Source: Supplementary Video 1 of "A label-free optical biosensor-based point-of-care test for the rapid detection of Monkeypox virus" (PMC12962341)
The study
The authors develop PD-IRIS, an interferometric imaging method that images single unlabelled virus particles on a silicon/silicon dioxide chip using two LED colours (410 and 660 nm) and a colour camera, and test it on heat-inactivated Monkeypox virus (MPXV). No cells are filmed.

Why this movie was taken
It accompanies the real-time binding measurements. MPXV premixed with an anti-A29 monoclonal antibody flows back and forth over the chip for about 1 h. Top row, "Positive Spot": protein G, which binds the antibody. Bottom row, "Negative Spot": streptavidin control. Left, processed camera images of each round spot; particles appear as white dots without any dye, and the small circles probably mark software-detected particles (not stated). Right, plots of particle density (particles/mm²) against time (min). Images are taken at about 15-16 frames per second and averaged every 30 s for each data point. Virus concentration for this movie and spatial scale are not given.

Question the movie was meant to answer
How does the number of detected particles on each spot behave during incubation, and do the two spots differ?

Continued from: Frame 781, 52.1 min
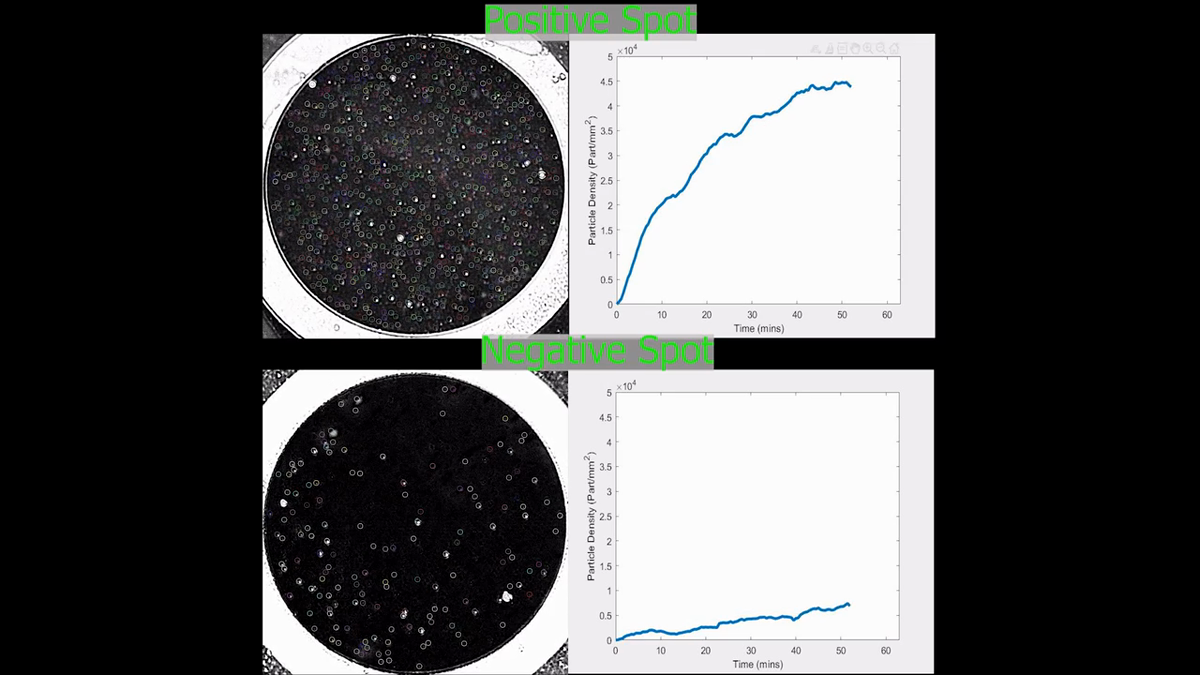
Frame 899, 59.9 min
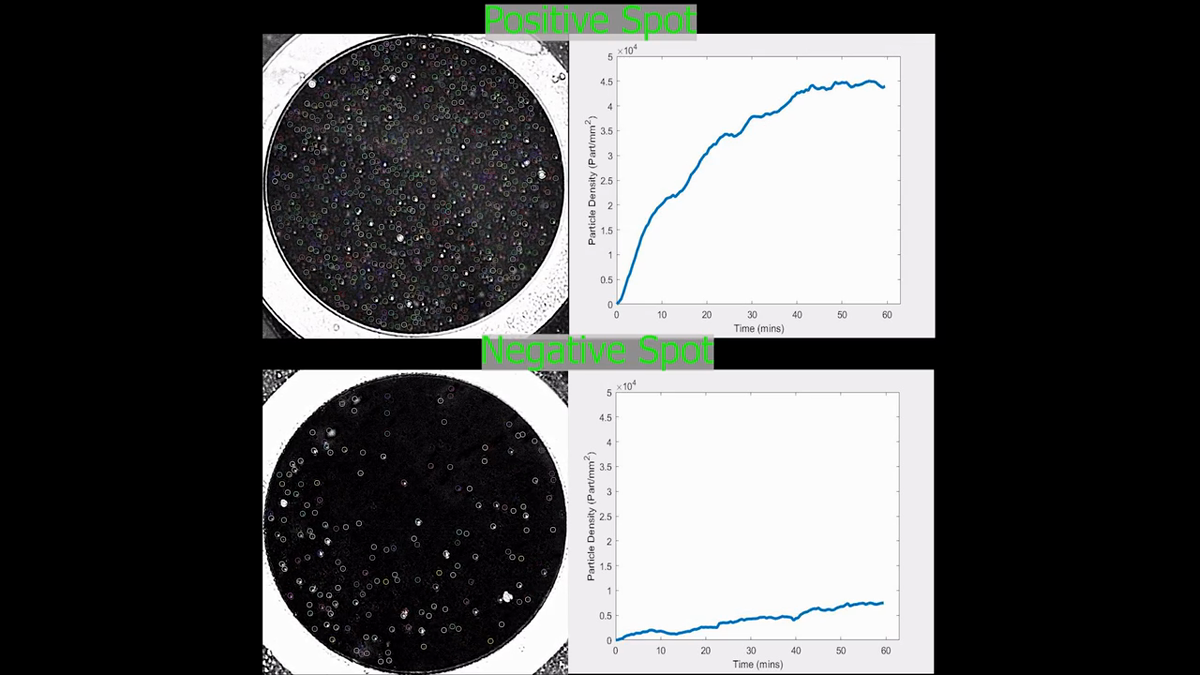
Protein G has reached its longest plateau, with little net gain for about 16 minutes. Its density recovers from 44,000 to about 45,000 particles/mm² near 56 min, then slips to roughly 43,800. Beneath this steady number its captured population turns over: some 12 to 16 per cent of circled particles disappear every four minutes and similar numbers appear, including a few bright newcomers that stay. Small swings such as the drop at 52 min are what a fluctuating balance would produce.

Streptavidin also levels off, wavering between about 7,200 and 7,500 as particles turn over. One of a pair just above the centre disappears by 54.7 min, while a pair at the upper right appears at about 54 min and stays. Such exchange fits arrival balanced by release, though detection dropouts could contribute on both surfaces.

Because virions are apparently still being captured, protein G's plateau better fits loss catching up with arrival than a surface closed by free antibody. Partial Fc-site occupancy, a thinning virion supply or undercounting of closely spaced particles could still limit its height. After an hour the roughly sixfold difference supports specific capture, above a nonspecific background that grew late in the incubation.

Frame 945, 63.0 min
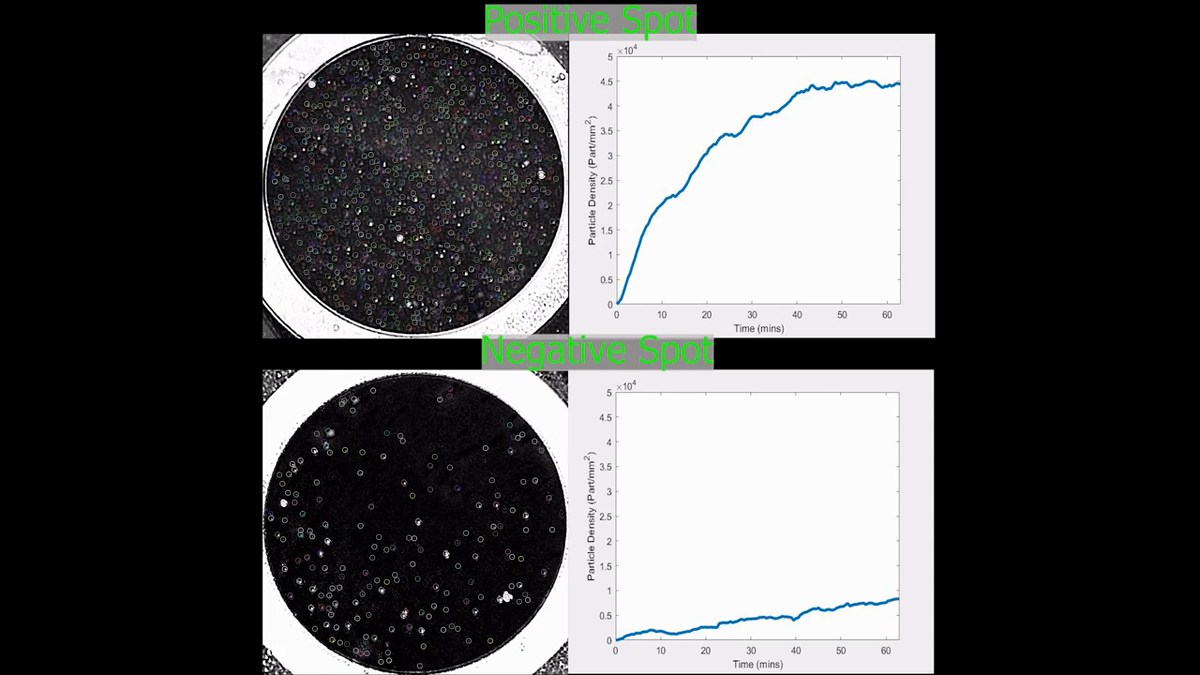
Protein G ends the run on its plateau, with little net gain but continuing exchange of antibody-coated virions. Its density recovers from about 43,800 to 44,400 particles/mm², within the wobble seen since 43.5 min. Most circled particles keep their places over these three minutes, while others vanish and new ones appear elsewhere.

Streptavidin instead resumes a slow rise, from about 7,400 to 8,300, its highest value, so the levelling I described at 59.9 min was only a pause. New candidates appear in its upper middle, where one present by 60.9 min stays and gains a close neighbour by 63 min. Others vanish, including one near the top and one right of centre, so arrival outpaces release rather than replacing it.

Continued arrivals on both surfaces, if they include virions, make a fully depleted sample unlikely. On protein G they also mean that Fc-binding sites remain usable, so loss matching capture is the most direct account of the plateau, with partial site occupancy, weaker delivery and undercounting as possible contributors. The final ratio, roughly fivefold, still supports specific capture, but late nonspecific sticking has eroded the contrast from its peak of about seventeenfold.

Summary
Anti-A29 antibodies on heat-inactivated Monkeypox virions leave Fc regions exposed for protein G to grip; streptavidin reports nonspecific sticking. After a lag of about a minute, protein G gained roughly 2,500 particles/mm² per minute, reaching about 21,500 by 11.6 min. It stalled near 11.5-13 and 24-26.5 min, with a slower pause after 30 min, but capture resumed each time, so those stalls were not saturation. It reached about 42,500 at 40 min, then held at 43,000-45,000 from 43.5 to 63 min. Almost no circled particles vanished in the first five minutes, but later about 12-20% disappeared every four minutes. The brightest particles nearly all stayed.

Streptavidin peaked near 2,000 at 8 min, fell to about 1,300 at 12.9 min, then climbed unevenly to about 8,300 at 63 min as particles came and went. Its circles were shorter-lived than protein G's before about 24 min but lasted at least as long afterwards. Late arrivals on both surfaces argue against an exhausted sample if they are virions.

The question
The movie answers this clearly for particle number and only partly for mechanism. Protein G rises quickly, slows in steps and plateaus; streptavidin stays low but creeps upward. They separate by 5.5 min (about 12,000 against 1,400), and the 11.6, 35.6 and 48.7 min frames show the gap in both circles and plots. The ratio peaks near seventeenfold at 12.9 min and ends near fivefold at 63.0 min. The difference in density barely grows after 40 min, when it is about 38,000, and ends near 36,000. Specific capture is strongly supported by the number captured, not by how long particles stay. One spot of each type, without virus-free or antibody-free controls, cannot prove that the counted particles are virions held by Fc.

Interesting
1. Protein G's plateau hides continuing exchange. From 43.5 min new circles appear about as fast as old ones vanish, and the whole curve roughly follows an approach to balance with a time constant near 20 min, close to that expected from the observed losses. Confidence is moderate, because dropouts among faint, crowded particles mimic release; partial Fc-site occupancy, thinner supply or undercounting may also contribute. A buffer wash with particle tracking, removing free antibody and varying protein G density would separate these.

2. Protein G captures in bursts around that smooth trend. The pauses probably reflect changing delivery, perhaps from the reversing flow. Its background brightened abruptly near 13 and 27 min, close to both recoveries, so an imaging change could contribute. Confidence is moderate for the pattern and low for the cause. Logging pump direction and focus, or repeating under steady one-way flow, would test it.

3. Streptavidin holds both short-lived and persistent particles, with more toward its lower left and few at its upper right by 63 min, while protein G's are more evenly spread. This could reflect different particle types, uneven surface chemistry or uneven flow. Confidence is high for the pattern and low for its cause. A rotated chip and staining for virus would test it.

